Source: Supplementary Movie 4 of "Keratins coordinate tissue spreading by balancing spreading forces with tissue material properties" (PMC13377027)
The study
During epiboly, the enveloping cell layer (EVL), a thin epithelium at the embryo surface, spreads over the large yolk cell. An actomyosin band in the yolk syndytial layer (YSL), the thin cytoplasmic layer at the yolk surface, pulls on the EVL margin. The authors alter this pulling and study keratin filaments in live embryos.

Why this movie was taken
It compares a control embryo (left, "Control YSL"; phenol red injected into the YSL) with one given constitutively active RhoA mRNA (right, "CARhoA YSL"; injected into marginal blastomeres), a treatment meant to raise YSL contractility and pulling. Both are Tg(krt18:Krt18-GFP): the signal is GFP-tagged keratin 18 under its own promoter. The display runs from dark through green and yellow to white; no colour key is given, but this presumably follows intensity. Lateral view, 10 min per frame, 36 frames; the printed clock runs from 04:30:00 to 10:20:00 (hours post fertilization). Scale bar 100 µm.

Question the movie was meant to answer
Does changing the pulling force from the YSL affect keratin in the EVL over time, and if so, how?

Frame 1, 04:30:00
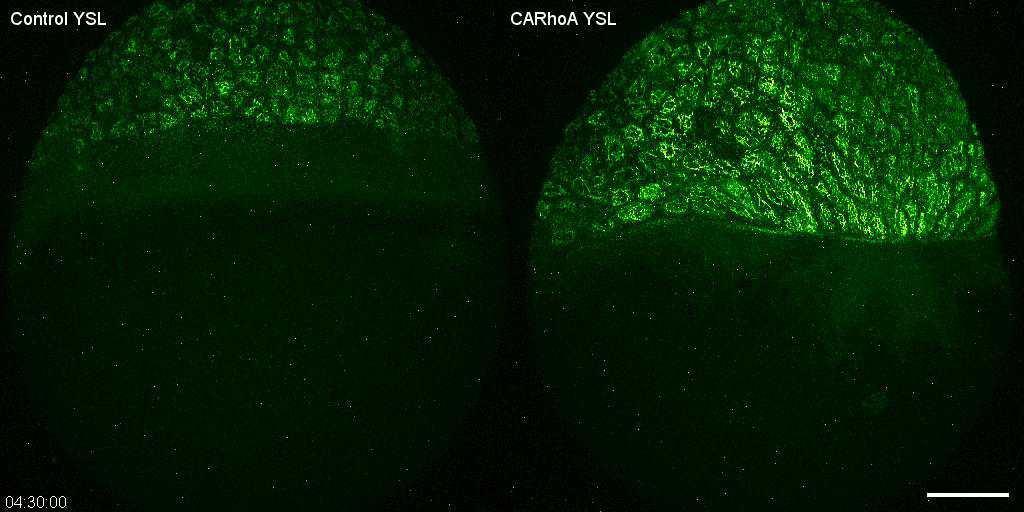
The EVL is a one-cell-thick epithelium covering the blastoderm and attached at its margin to the yolk cell. In epiboly, the actomyosin band in the YSL pulls that margin toward the vegetal pole, so EVL cells must stretch without tearing. Keratin 18 pairs with a type II keratin to form filaments that, in other epithelia, anchor at desmosomes and help cells bear strain. The experiment asks whether stronger pulling changes this network; Krt18-GFP reports keratin amount and arrangement, not tension itself.

In the control, EVL cells already contain keratin as small, separate meshes or rings, with little common orientation and a somewhat stronger signal near the margin. The yolk cell surface beyond carries only faint signal.

The CARhoA embryo already differs: its EVL holds more Krt18-GFP, and in one sector marginal cells are elongated toward the margin, with filaments running along that axis. Elsewhere along the margin, cells remain rounder, so the pull is probably uneven, perhaps because the RNA is unevenly distributed. A thin Krt18-GFP line follows part of the margin. Its EVL also reaches further over the yolk, but mounting or staging could contribute. With no earlier frame, baseline expression differences cannot yet be excluded.

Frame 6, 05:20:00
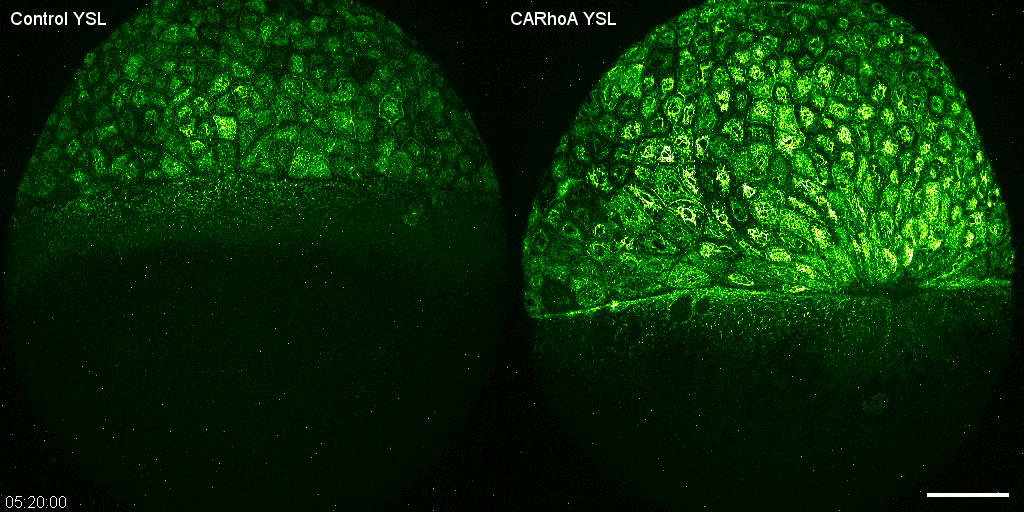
Both EVLs advance vegetally while building more keratin. The control margin moves about 65 µm in 50 minutes and gains on the faint belt ahead of it, probably the external YSL, which narrows from about 95 to 70 µm. The CARhoA margin moves about 50 to 60 µm in its fan sector and up to 90 µm away from it. Its average is close to the control's, so its lead reflects an earlier start more than clearly faster spreading.

Control cells replace separate meshes with finer networks that fill more of each cell, so some keratin build-up is part of normal epiboly. Krt18-GFP rises further in CARhoA cells: many carry thick bundles or rings, probably around the nucleus, within a finer mesh. Stronger pulling may promote filament assembly or stability, although higher reporter expression could also contribute.

Elongated CARhoA cells increasingly fan toward one point on the margin, where a dark spot appears from about 05:00. This suggests a local contraction focus drawing cells in, though that part of the margin is not moving faster; the spot may be tissue pulled out of focus. Elsewhere the marginal keratin line strengthens. In both embryos, keratin puncta appear beyond the margin, in the YSL; a closer view of another pair in this study resolves such puncta as short filaments.

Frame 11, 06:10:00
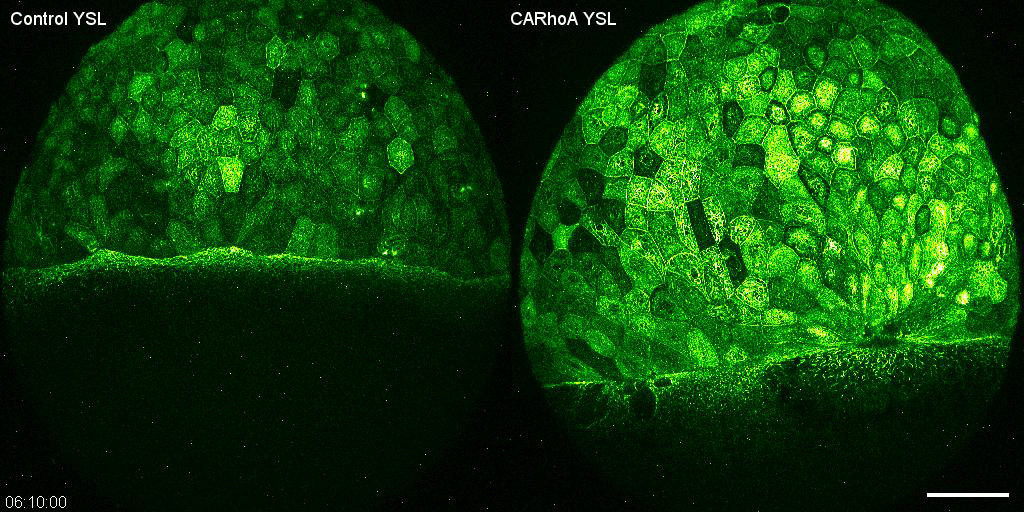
Keratin in both epithelia shifts from separate rings and meshes to sheet-like networks reaching the cell borders. In CARhoA cells, the thick rings loosen into meshwork, first away from the contraction focus and later near it, while border outlines appear and dark gaps between networks close. Probably the cells are flattening and filaments are spreading from around the nucleus toward desmosomes, though a focal shift could add to this. A few cells stay almost empty beside bright neighbours, so keratin level is also set cell by cell.

Krt18-GFP rises by a fifth to a quarter in both EVLs, so the gap comes from the higher CARhoA starting level more than from a faster relative gain now. From about 05:50 keratin also concentrates in a scalloped line at the control margin. The CARhoA margin had this line earlier, so extra pulling may advance or amplify a normal response. As the control margin advances, the punctate external YSL belt narrows from about 70 to 20 µm, whereas CARhoA YSL puncta become denser short filaments.

The control margin moves about 90 µm. The CARhoA margin moves about 65 to 70 µm at its focus and up to 105 µm away from it, so it tilts: more keratin brings no clear overall gain in speed, and the focus lags. The cell fan persists there.

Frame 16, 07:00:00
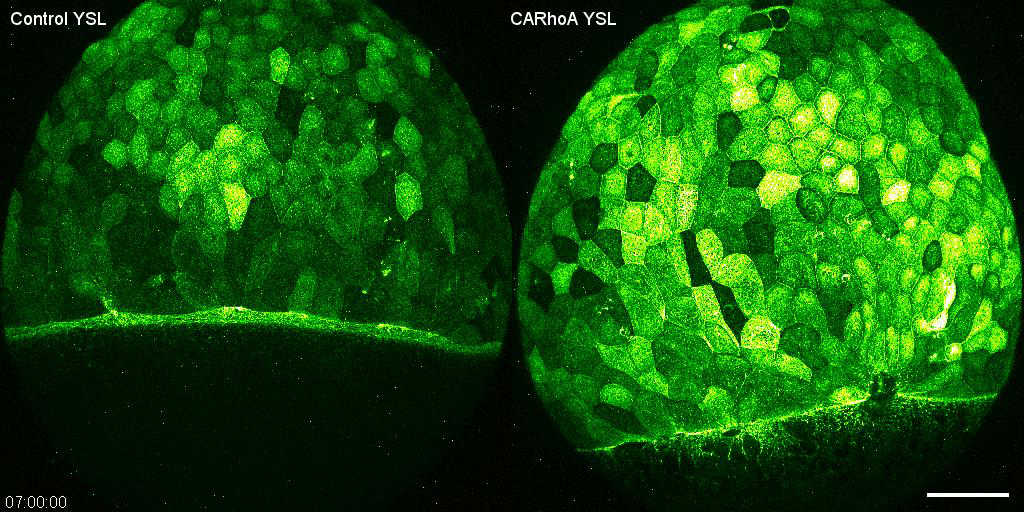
Both epithelia keep spreading while their keratin settles into finer networks that fill the cells. In the CARhoA embryo, the remaining thick rings mostly give way to dense, fine-grained meshwork and Krt18-GFP rises by nearly a fifth, with a few cells near saturation. The control EVL gains about a tenth overall, mainly in a cluster away from the margin, but its marginal zone dims by more than a quarter. There, stretching probably thins the network faster than cells add keratin, whereas the CARhoA marginal zone holds its level. A few CARhoA cells remain almost empty though stretched beside bright neighbours, so strain alone does not set keratin level; mosaic transgene expression may contribute.

The control margin straightens from a scalloped line into a smooth, continuous keratin band, suggesting more even tension around it, and the punctate YSL belt ahead nearly disappears. It is probably gathered at the margin as the external YSL narrows. CARhoA YSL keratin persists, forming longer strands that extend vegetally away from the focus, while thinning near it. The dark focus travels with the margin and cells still converge on it.

The control margin advances about 85 to 95 µm and the CARhoA margin about 70 µm, so more keratin still does not bring faster spreading.

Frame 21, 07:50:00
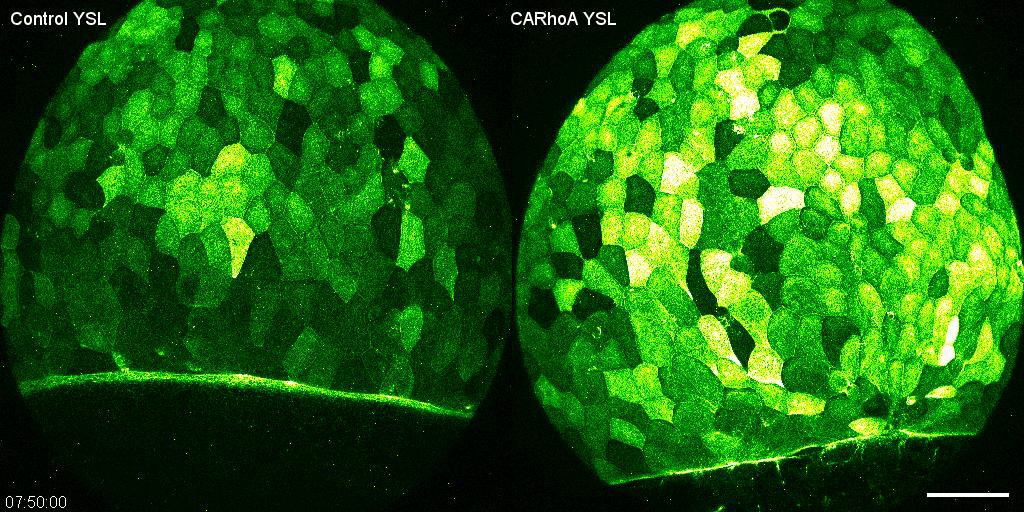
The control EVL margin is now well past the embryo's widest point, so its circumference shrinks as it advances. Circumferential contraction of the YSL actomyosin band can therefore add to the vegetal pull. Control cells become larger and more angular, and some elongate toward the margin: one keratin-rich cell is drawn into a narrow wedge. Krt18-GFP rises by about a tenth overall and cell outlines sharpen, but stretched cells near the margin dim slightly further.

CARhoA cells accumulate keratin faster, by about a quarter, and a few approach saturation, which hides their filament detail. Some almost empty cells remain among them.

The earlier CARhoA YSL network does not persist: its puncta and strands largely disappear by 07:50, leaving a few short strands near the focus. The advancing margin probably gathers or covers them, as in the control, only later. From about 07:20 the dark spot stops travelling with the margin. Cells close in ahead of it, leaving it about 40 µm behind by 07:50, while neighbours still converge on the margin itself, suggesting that local pull remains.

The control margin advances about 80 µm and the CARhoA margin 45–50 µm. Correcting for surface curvature from the margin's width raises the CARhoA figure only to about 60 µm, so its spreading is probably beginning to slow.

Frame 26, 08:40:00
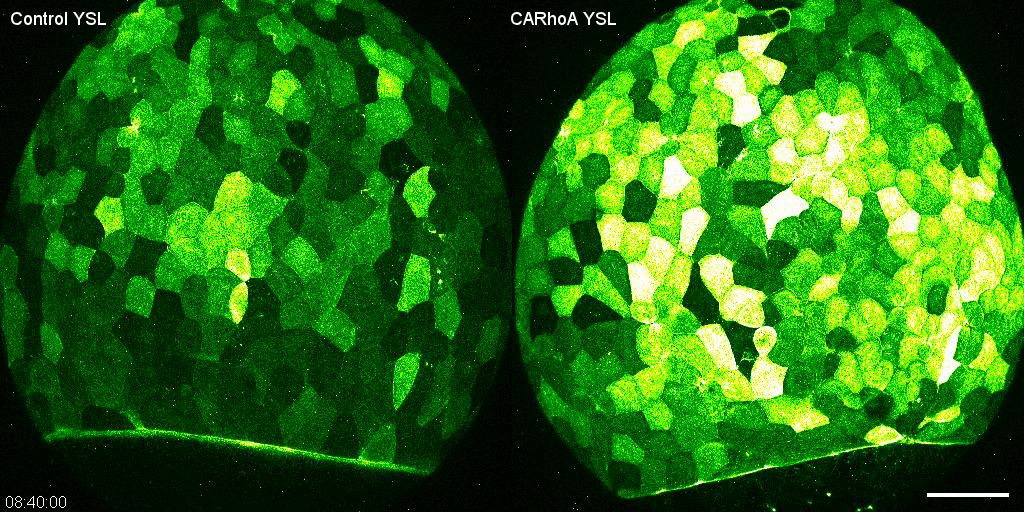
Both EVLs accommodate strain partly by dividing. In the control, between 08:00 and 08:10, the keratin-rich wedge-shaped cell splits along its long axis, placing one daughter vegetal to the other. A bright point of Krt18-GFP still joins them at 08:40, probably keratin gathered at the narrow bridge left by cytokinesis; EVL daughters are known to stay joined by such bridges (PMC8034978). In other work, tension-aligned EVL divisions help release stress; this one fits that idea but does not test it. Keratin otherwise changes little in the control.

CARhoA cells gain a further 15% or so in Krt18-GFP and divide too. A keratin-poor cell splits into two rounded daughters by 08:10, and a saturated cell toward the animal pole pinches in two at 08:40. Star-like convergences of bright cells appear among these, toward the animal pole from 08:20 and nearer the margin from 08:30. Most are probably neighbours drawn in by cytokinetic furrows, as at the control division, though loss of a cell cannot be excluded at each one.

The control margin advances 60–75 µm and its visible width shrinks by about 15%. The CARhoA margin advances only about 10–20 µm. Allowing for surface curvature, this is roughly 15–30 µm against about 85 µm, so the CARhoA slowing is real and not a foreshortening effect.

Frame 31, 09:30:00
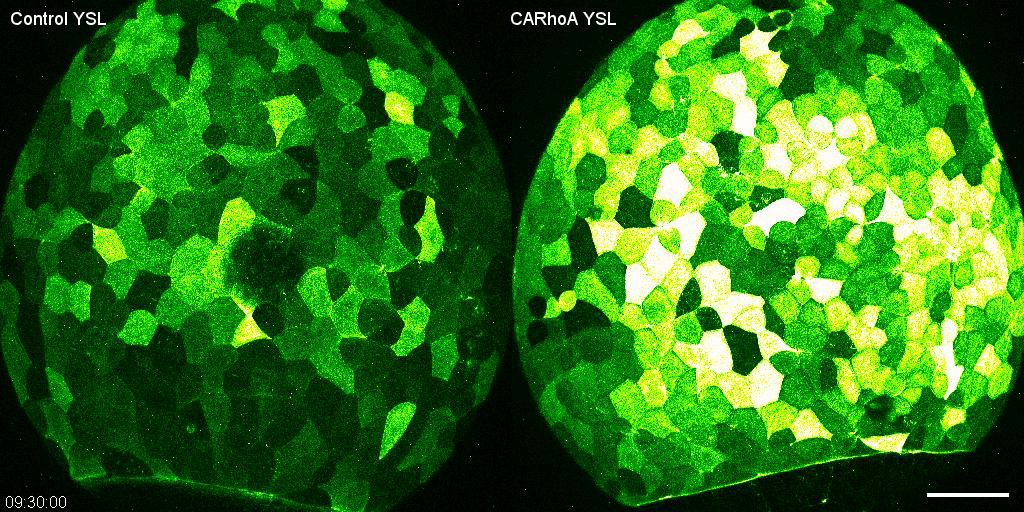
Control cells keep the keratin level they had built, while their margin still closes: it advances about 50 µm and its visible width shrinks by roughly a quarter. The CARhoA margin moves only about 10 µm, although its cells accumulate still more Krt18-GFP. The control margin is now the narrower one yet moves faster, which confirms the CARhoA slowing. Heavier keratin may stiffen that EVL, or excess RhoA activity may disturb YSL contraction; these frames cannot separate them.

Divisions continue in both EVLs and reshape the cells around them. A nearly empty control cell splits between 08:50 and 09:00, and other control pairs form by 09:20. In the CARhoA embryo keratin-poor cells split by 09:10 and by 09:30. The new daughters have rounded borders that bulge into their neighbours, which become concave or star-shaped, including the keratin-rich control pair, still joined at a bright point. Newly divided cells probably have higher cortical tension or pressure than the cells around them.

From about 09:10 a dark patch opens beside the control's keratin-rich cluster and reaches about 60 µm by 09:30. Its soft edge crosses cell borders, and it stays at the middle of the visible hemisphere while cells move past it. The EVL nearest the objective has therefore probably risen out of the imaged volume, rather than losing keratin.

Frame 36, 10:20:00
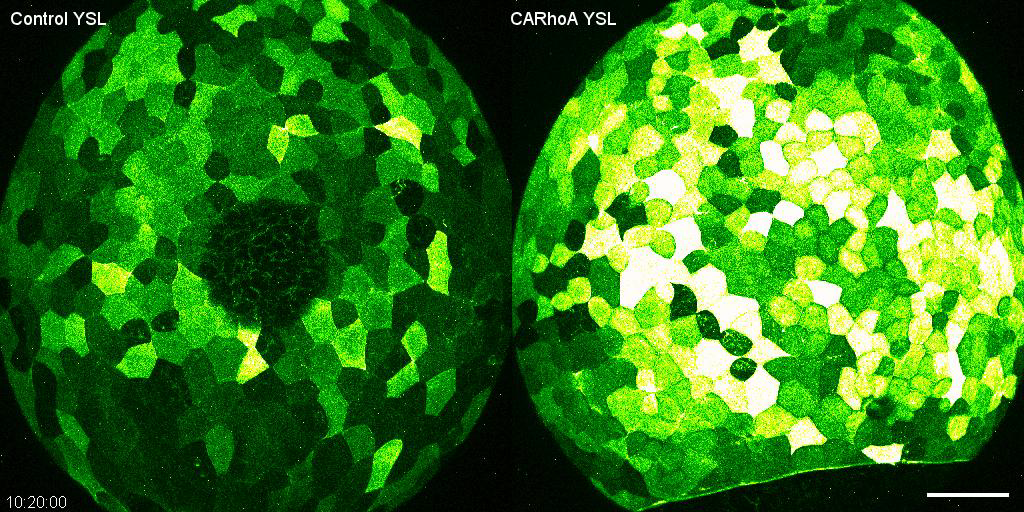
Epiboly continues in the control, whose margin leaves the field by about 10:10, while the CARhoA margin creeps only about 10 µm and its visible width shrinks slightly. CARhoA cells still gain Krt18-GFP, by roughly a tenth; control cells gain none.

Both EVLs keep dividing. One keratin-rich control cell splits by 09:40 and another by 10:20, each pair joined at a bright point. In the CARhoA embryo a saturated cell splits by 09:40. A nearly empty cell splits by 10:00 beside a pair formed earlier, making a chain of rounded dark cells with keratin puncta. In dividing cells of mouse embryos, keratin becomes partly diffuse and dotted during mitosis (PMC4355630), which could explain the puncta, but these cells were already dim.

The control's dark disc widens to about 145 µm, still centred on the middle of the embryo while EVL cells move past it. Inside it a mesh of much smaller outlines appears, probably deep cells. Both features fit an EVL that has risen above the imaged volume there, so keratin need not be lost.

Overall, the movie supports higher pulling promoting keratin build-up, but one embryo pair with different starting levels cannot prove it.

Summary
The EVL spreads over the yolk while the YSL pulls its margin vegetally, and its keratin network is built and rearranged as it stretches. At 04:30 control cells hold small, separate keratin meshes. CARhoA cells already contain more Krt18-GFP, some in filaments aligned toward a margin focus. By 06:10 both epithelia form finer networks reaching cell borders, keratin gathers at the control margin, and the control's external YSL belt has narrowed from about 95 to 20 µm. By 07:50 both margins carry a continuous keratin band, the YSL puncta have largely gone, and a few CARhoA cells approach saturation. The control margin advances about 385 µm by 08:40, shrinks in visible width, and leaves the field by about 10:10. The CARhoA margin starts further vegetally but slows after about 07:30 and creeps only 10–20 µm per 50 minutes after 07:50. Both EVLs accommodate spreading through shape change and divisions, clear from about 08:00; late on, the rounded daughters sit among concave neighbours. The control's dark disc probably reflects EVL rising out of the imaged volume, exposing deep cells, rather than keratin loss.

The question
Partly. Raised YSL contractility accompanies more keratin at every time: compare 04:30, 06:10, 07:50 and 10:20. The EVL signal above background is about 1.8 times the control's at the start and 3.5 times at the end, because CARhoA cells keep gaining while the control plateaus after about 07:50, so the difference is not just the starting offset. A second pair, in the study's close-up CARhoA movie, starts nearly equal and reaches about 1.7-fold by 07:20. Near the control margin, signal falls as cells stretch after 06:10, whereas the CARhoA marginal zone holds or gains. Early filaments align with elongated cells near the focus, and the marginal keratin line appears earlier, suggesting that pulling also affects organization. However, the movie shows one embryo per condition, does not measure tension, and has no pre-treatment frame. Controls in two other movies of the study brighten throughout and reach near saturation, so this control's late plateau is not general, though display settings may differ. Transgene dose, staging and the differing injections remain possible contributors, and saturation hides part of the late difference. Dim stretched cells show that strain alone does not set keratin level.

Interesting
First, keratin in the YSL appears as puncta, lengthens into strands in CARhoA by 07:00, then disappears as the margin advances. The margin may collect it into its band, or simply cover it. The sequence is clear; its cause is uncertain. Photoconverting YSL keratin would show whether it joins the band.

Second, nearly empty cells persist beside keratin-rich ones in both embryos (07:50 to 10:20), as they also do in the study's other movies. This could be mosaic transgene expression or real differences in how cells respond to strain. I am confident of the pattern and favour mosaicism weakly. Staining endogenous keratin, combined with laser ablation of cell borders, would test both.

Third, the CARhoA margin slows although its keratin keeps rising. Correcting for surface curvature leaves it several times slower than the control by 08:40. A stiffened EVL could resist spreading, or excess RhoA could disrupt the YSL band. The slowing is clear in this embryo, the cause open. Reducing keratin in CARhoA embryos while imaging YSL myosin and measuring recoil would separate these explanations.

